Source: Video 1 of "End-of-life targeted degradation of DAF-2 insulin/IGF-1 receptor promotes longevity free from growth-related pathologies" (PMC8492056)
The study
The authors tagged the endogenous DAF-2 insulin/IGF-1 receptor of C. elegans with a degron, so that adding the plant hormone auxin targets it for degradation by TIR1, expressed in all somatic cells. They test what this does to development, adult traits and lifespan at different ages and temperatures.

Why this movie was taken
Some daf-2 mutants (class II, such as e1370) are known to become quiescent or immobile as adults at 25°C. The movie is part of checking adult traits in the degron strain. It shows DAF-2::degron animals treated with 1 mM auxin, at day 7 of adulthood, at 25°C, on culture plates from a lifespan assay. Numbers shown in the movie refer to different plates. The view is a round, transmitted-light-like field; no fluorescent marker is described. No untreated control is mentioned in the caption. Frame interval, playback speed and scale are not given; many frames are repeats. The exact start of auxin treatment is not stated for this movie.

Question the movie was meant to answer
What is the movement behaviour of these animals at this age and temperature?

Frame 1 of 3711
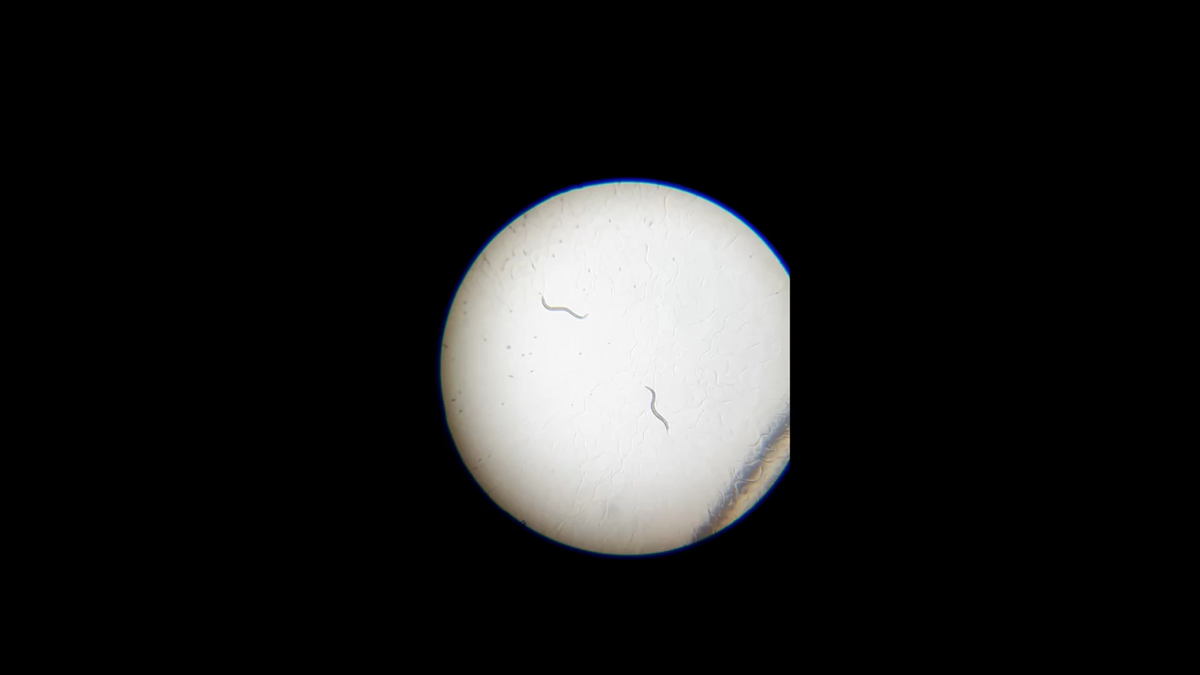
Two adult C. elegans lie on the agar of a lifespan plate, each a motor system whose output is the shape of its body. Command interneurons and excitatory and inhibitory motor neurons normally alternate contraction of dorsal and ventral body-wall muscle, sending bends along the worm and pushing it over the surface. DAF-2, the insulin/IGF-1 receptor, acts upstream: its PI3K–AKT signalling keeps the transcription factor DAF-16/FOXO out of the nucleus, tuning metabolism, stress resistance and ageing. Here auxin should let TIR1 mark degron-tagged DAF-2 for the proteasome in somatic cells, although no marker in this movie reports that loss. Class II daf-2 mutants such as e1370 can become quiescent at 25°C; the test is whether receptor depletion does the same by day 7 of adulthood.

Both animals hold shallow, S-shaped bends along slender, intact bodies, so their muscles have set a crawling-type posture rather than lying straight or limp. Sinuous grooves across the agar show that worms have crawled here earlier, though not which worms or when. A quiescent worm can also rest in a bent posture, so one frame cannot separate crawling from pausing; only bends travelling along the body, or displacement, will.

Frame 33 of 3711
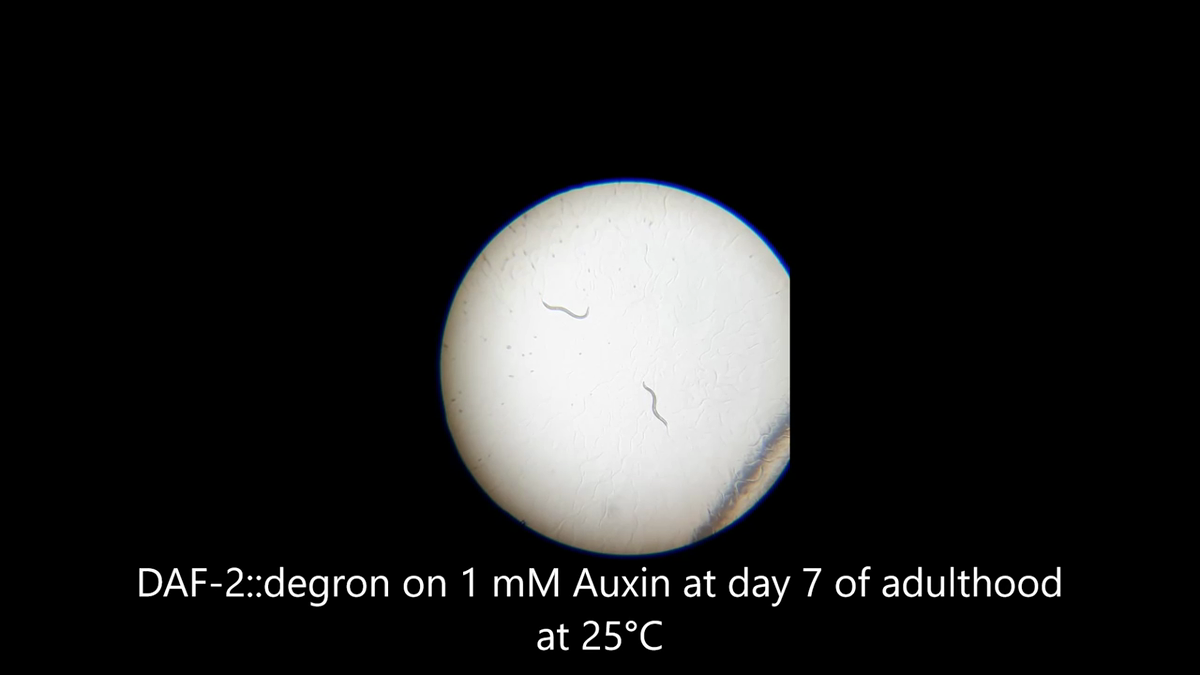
Both animals are crawling, which settles the question left open by the first frame: neither is quiescent here. Each worm slides along its own sinuous path by roughly a tenth of a body length or slightly more. The trailing end follows the curve already laid down, while the leading end bends onto new agar. One worm's leading tip curls into a fresh bend as the hook at its opposite end is drawn out; the other advances in a different direction while keeping its S-shape. The grooves in the agar stay put, so this is not plate drift.

Such low-slip gliding implies that motor neurons are still passing alternating dorsal and ventral contractions along the body-wall muscle. The finer trailing end of the second worm is probably its tail, making this forward crawling, but the heads are not resolved well enough to exclude reversal. Without a frame interval or a control, speed cannot be judged, nor can this brief bout exclude quiescence at other times.

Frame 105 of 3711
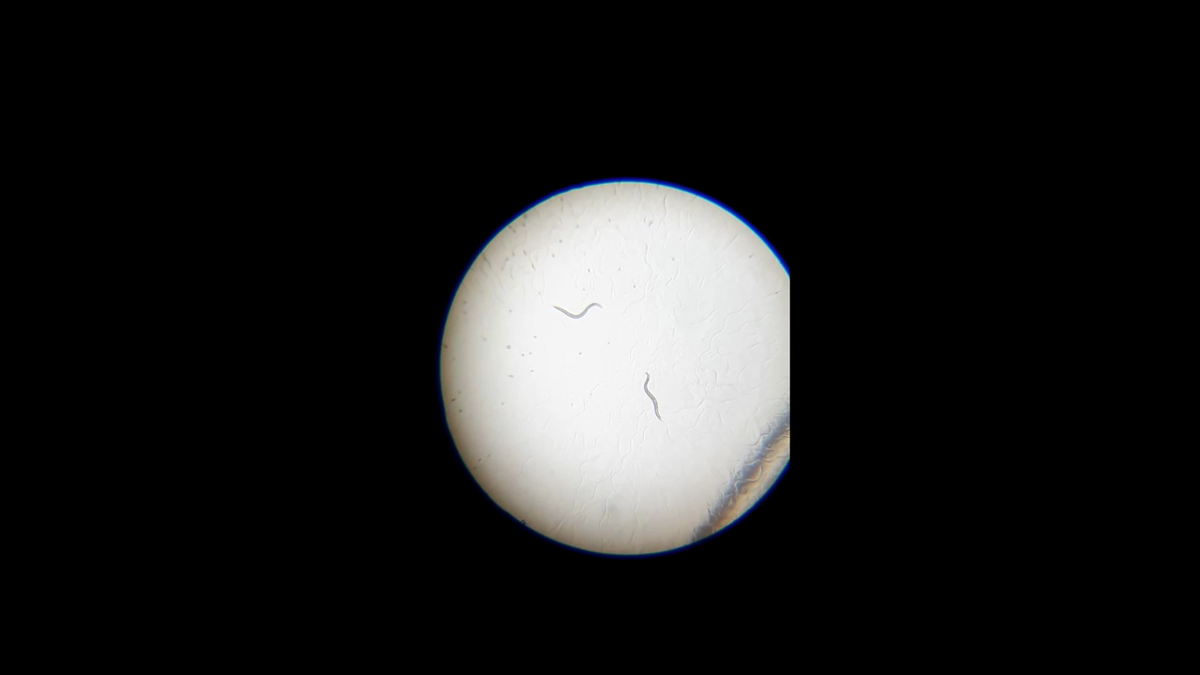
Both worms keep crawling without a visible pause, each sliding by roughly a fifth of its body length, so the motor rhythm is sustained rather than a single twitch. In the upper worm, the leading tip goes from pointing up to arching over and turning down, starting a bend of the opposite sense. Its deepest bend stays almost fixed on the agar while the body passes through it, meaning the bend shifts tailward relative to the body as the worm advances. In the lower worm, the leading tip swings to one side and then back, while the finer end trails. This strengthens the reading of forward crawling led by the head.

In other work, B-type motor neurons sense bending just ahead of them and drive the same bend behind; that relay probably carries these waves. These two animals therefore lack persistent immobility, but their degree of DAF-2 loss and any subtler slowing remain unmeasured.

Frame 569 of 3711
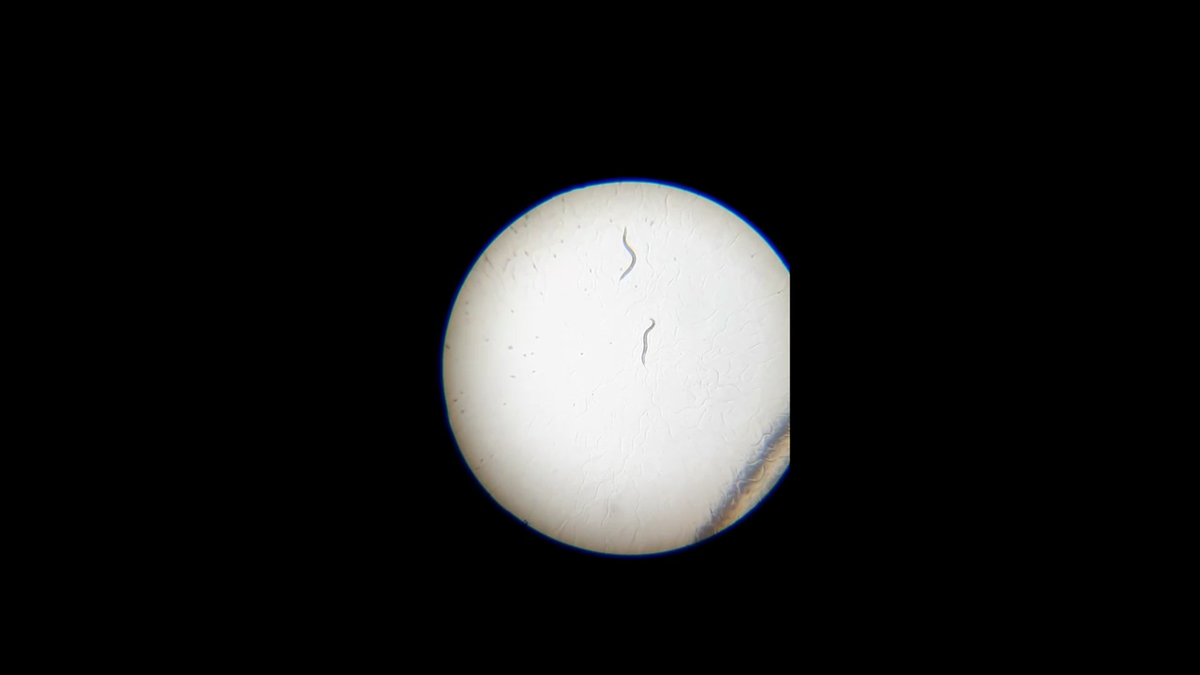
Both animals sustain forward crawling across this whole stretch, so the motor circuit keeps cycling through repeated bends without a visible stop or reversal. The upper worm moves about one and a half body lengths and the lower one about one, in similar steps at each sampled moment, with the same end leading throughout. That consistency further supports head-first crawling.

The upper worm also steers. Its head bends repeatedly toward one side, and the body follows through the curve until its heading has turned by roughly a right angle, without the tight coil of an omega turn. In other work, head motor neurons such as SMB and SMD bias dorsal–ventral neck bending to curve a run; that is the likely mechanism here. The lower worm keeps a nearly constant course, its head swinging to either side.

So both propulsion and, in one animal, steering work at day 7. The sample is two worms on one plate, with no control or receptor readout, so slowing or later quiescence remains possible.

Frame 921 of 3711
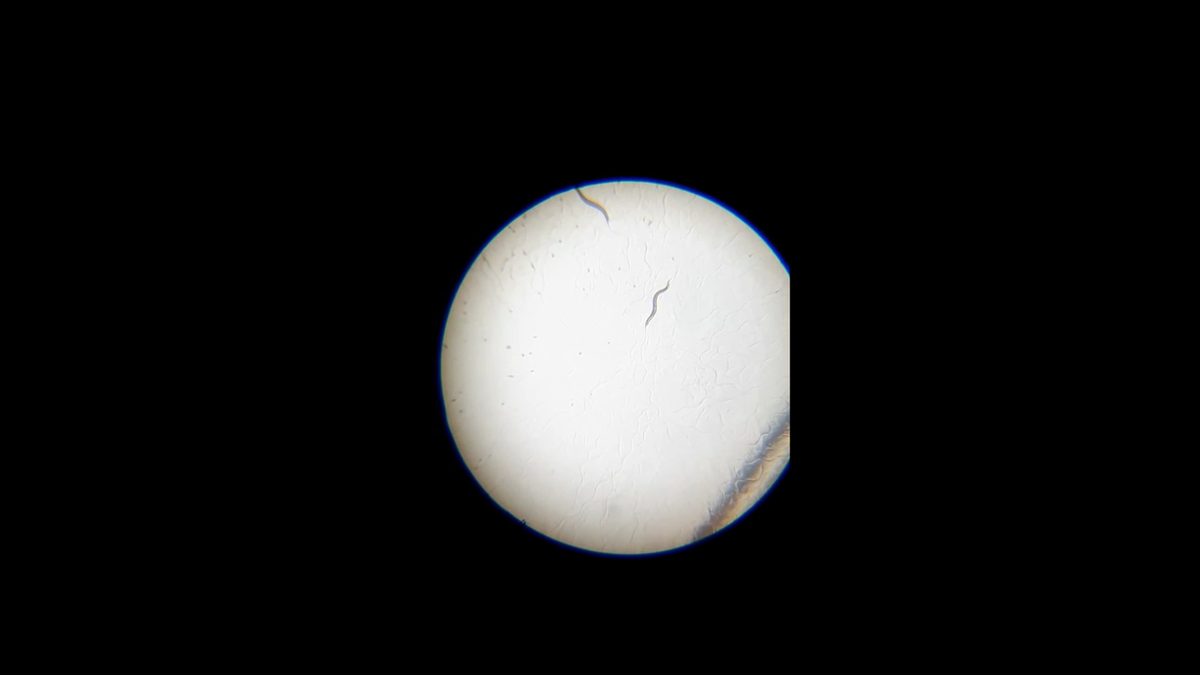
Both animals keep crawling forward with no visible pause or reversal, so the motor circuit's output is still sustained. The lower worm advances by a bit under one body length in nearly even steps. Its head swings to one side and back about twice, and each bend remains near the same place on the agar while the trunk and tail slide through it. That low slip suggests body-wall muscle still contracts strongly enough along the whole body to push against the surface.

The upper worm covers about one body length. It bends its head sharply to one side, then counter-bends, and settles on a new, oblique heading as the tail follows through the curve. Alternating head bends after an asymmetric one fit a gradual steering correction better than an escape turn, although its cause is unknown. Its head has now left the field, so its behaviour will soon be unobservable, but it leaves while moving. Continued locomotion argues against persistent paralysis in these two worms, without showing that their vigour is normal.

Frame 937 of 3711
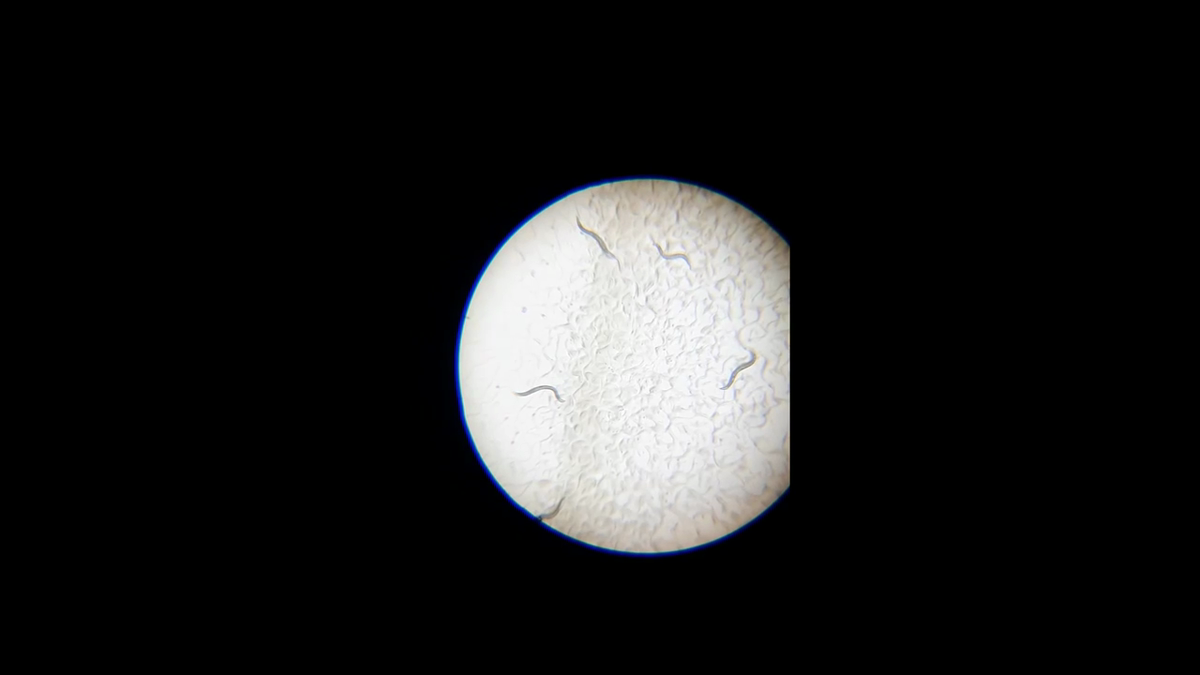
The recording jumps to another field, probably another plate, so these five worms are a new sample and the change of scene is not locomotion. Here the agar carries what looks like the bacterial food lawn, its rough surface densely carved with intersecting sinuous grooves. These grooves record much crawling on food, although by which worms and when is unknown. The animals lie on the lawn or near its edge, all holding curved, crawling-type postures.

Too little time passes to judge them all. The worm just outside the lawn appears to slide toward it by somewhat under a tenth of a body length, its near end reaching the lawn; the others change too little to separate slow crawling from pausing. Slow movement would be ambiguous here: in other work, food promotes low-speed dwelling through serotonin and opposes PDF-driven roaming, so feeding state could resemble mild quiescence.

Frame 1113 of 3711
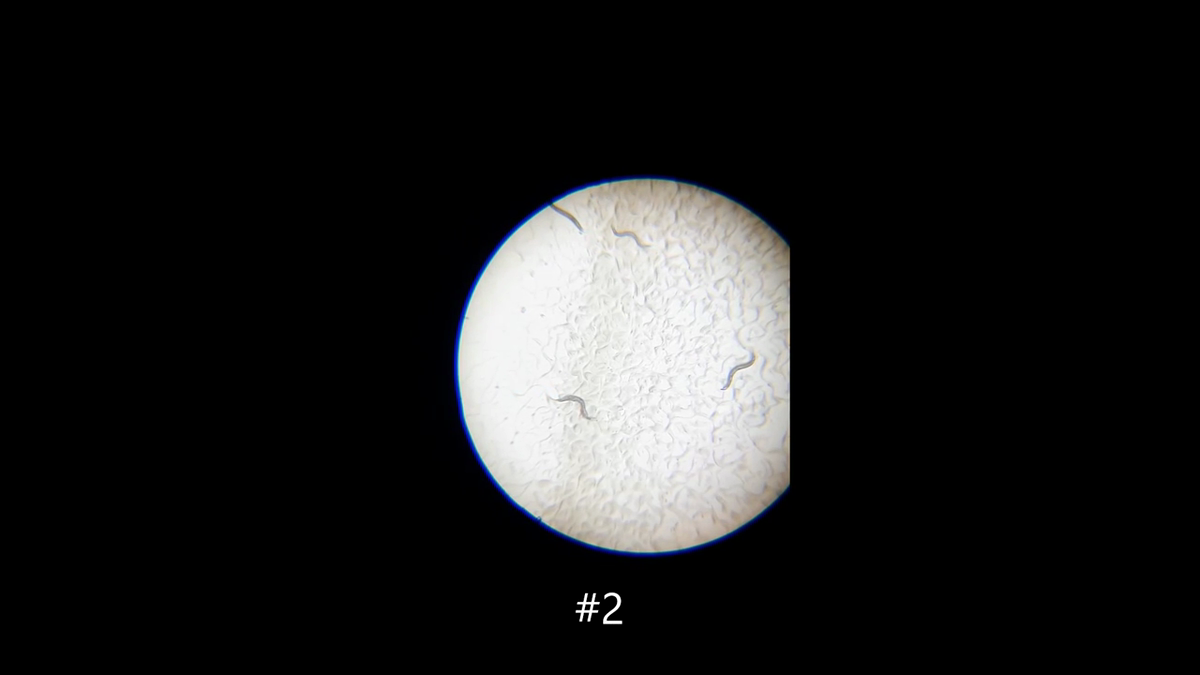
All five worms are moving, so the four left undecided at the start of this plate were not quiescent. The worm outside the lawn crawls onto the food, advancing somewhat under a body length as its bend flips sense and flips back, about one full undulation. One worm near the top of the field travels roughly a body length across the lawn; its neighbour slides partly out of view away from the lawn, and the lowest worm leaves completely.

The worm deeper in the lawn slides a short way along its curved track, then backs up along it, ending almost in its starting posture. The first and last frames alone would make it look still. Such switching probably reflects AVB and B-type motor neurons driving forward crawling and AVA and A-type neurons driving backing, although its head is not resolved well enough to say which stroke was the reversal.

Short back-and-forth movement on food fits dwelling, so this worm's small net displacement need not mean receptor loss has impaired it.

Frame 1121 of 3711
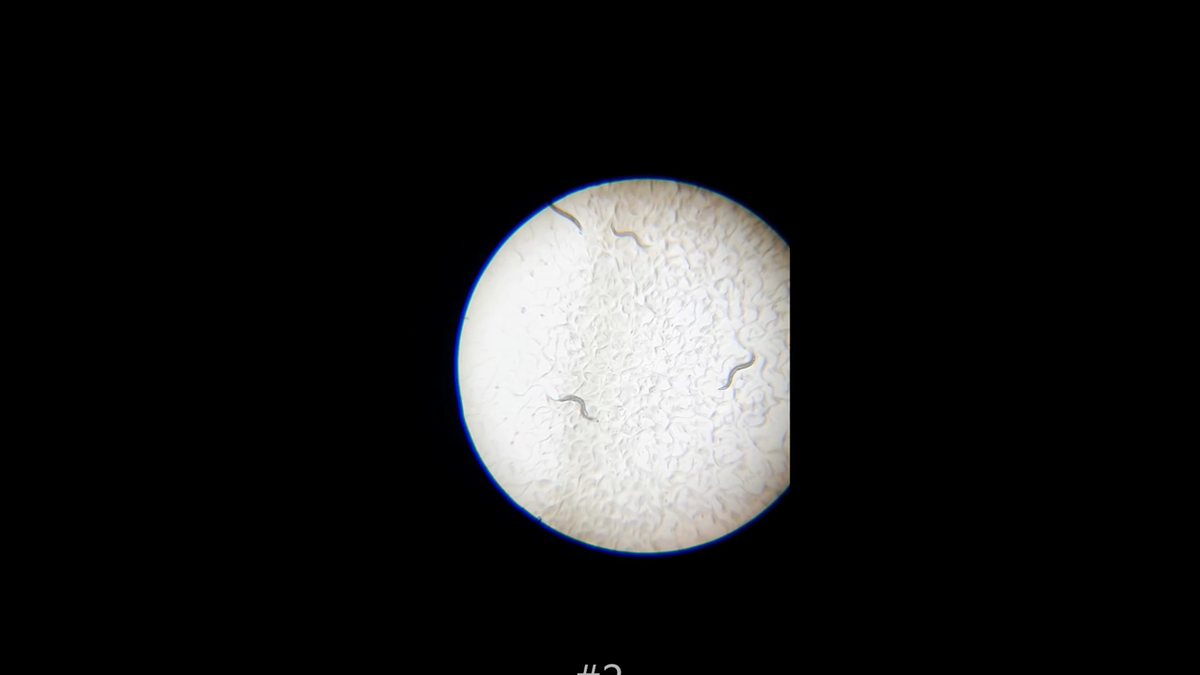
The worm that recently crawled onto the food keeps sliding deeper into the lawn. Its leading tip gains at most about a tenth of a body length, and the body follows with nearly the same bends. The step is small, but its direction continues the crawl already seen, so this is probably the same forward run, with the motor neurons still driving bends along its muscles.

The worm deeper in the lawn barely shifts, and the two near the top of the field hold their postures and places. All three moved earlier on this plate, and the interval is too short to separate slow crawling from a pause. Their stillness here therefore neither shows quiescence nor weakens the earlier finding that these worms can move. A brief pause on food is also normal in wild-type adults, so it could not by itself be attributed to loss of DAF-2.

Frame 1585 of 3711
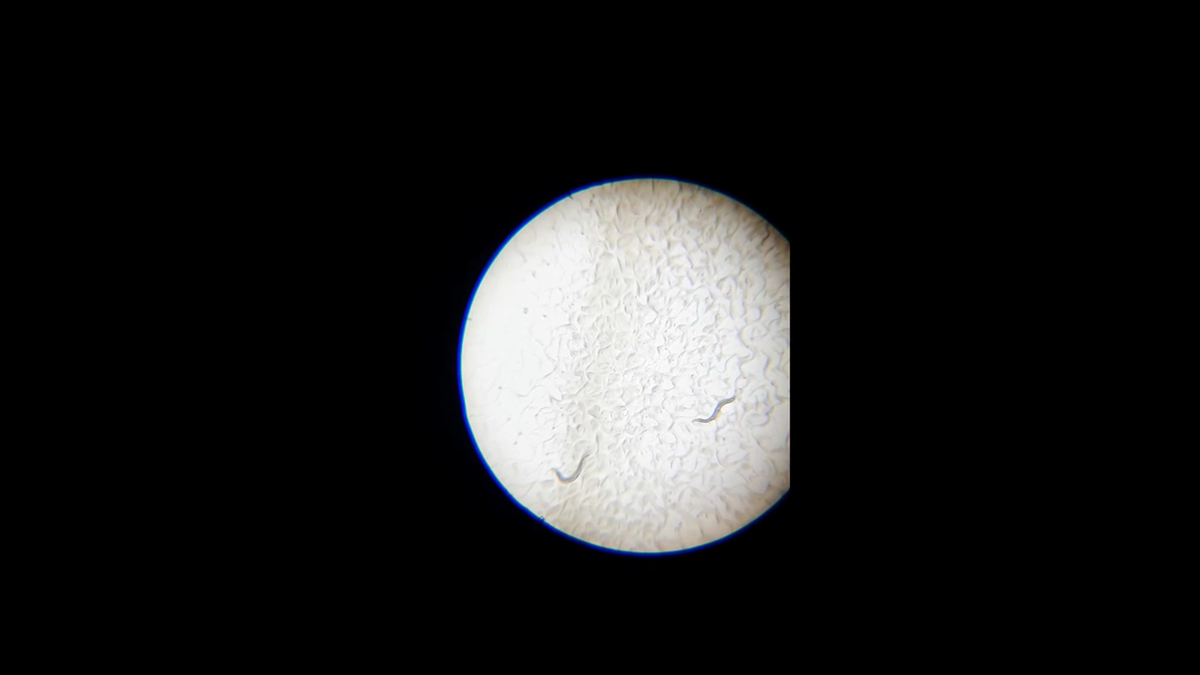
All four worms are crawling, so the stillness in the previous brief interval was slow movement or a short pause, not lasting quiescence. Of the two near the top of the field, the first leaves completely; the second slides out along nearly the same route until only its trailing tip shows, then stops withdrawing.

The worm that entered the food steers out of its inward course. Its head bends repeatedly to one side, carrying it along the lawn's edge and then toward the sparser border. There it backs by roughly a seventh of a body length, drawing its tip in along the groove it has just made, before the tip hooks the other way and it advances again. It covers well over a body length in all, without an omega turn. Oxygen, food and touch cues at lawn borders shape such steering in other work, but the trigger here is unknown.

The worm deeper in the lawn seems to back up slightly, then makes a steady run of about one body length. Its earlier back-and-forth was therefore only a passing phase, possibly dwelling, and its motor circuit can still sustain a run.

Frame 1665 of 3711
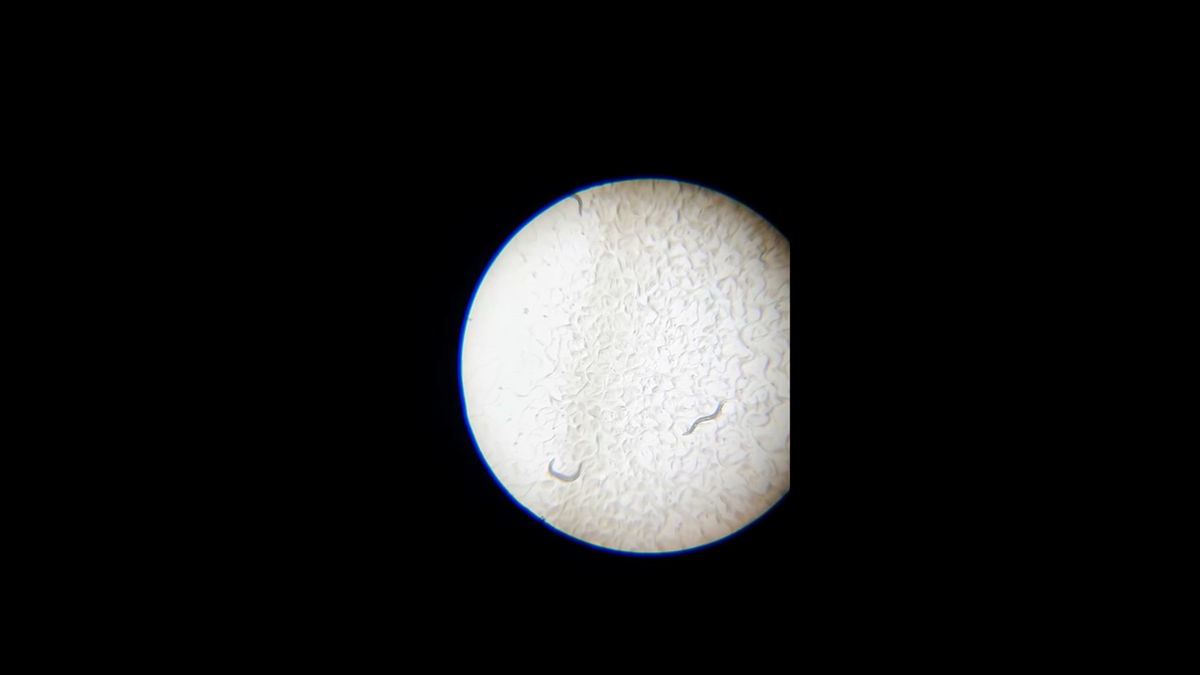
All three visible worms are crawling, so the motor circuit is still producing travelling bends. The worm at the sparse lawn border slides by roughly an eighth of its body length. Its leading tip keeps bending to the same side while the opposite end is drawn into the curve, turning a shallow hook into a U. The tip now points along the border instead of out of the food. This may be the start of a turn back or just one deep head swing; only the next bend will tell.

The worm deeper in the lawn continues its run by about a quarter of a body length, dipping its leading tip to one side while the trunk slides along behind.

At the upper edge, the tip left showing when the second worm slid out comes back in at the same place, and the body follows it through a curve. The end that had trailed now leads, so this is probably the same worm backing up, driven by AVA and A-type motor neurons, although the rest of its body is out of sight. It adds to the evidence that movement is common on this plate, though none of this measures whether its speed is normal.

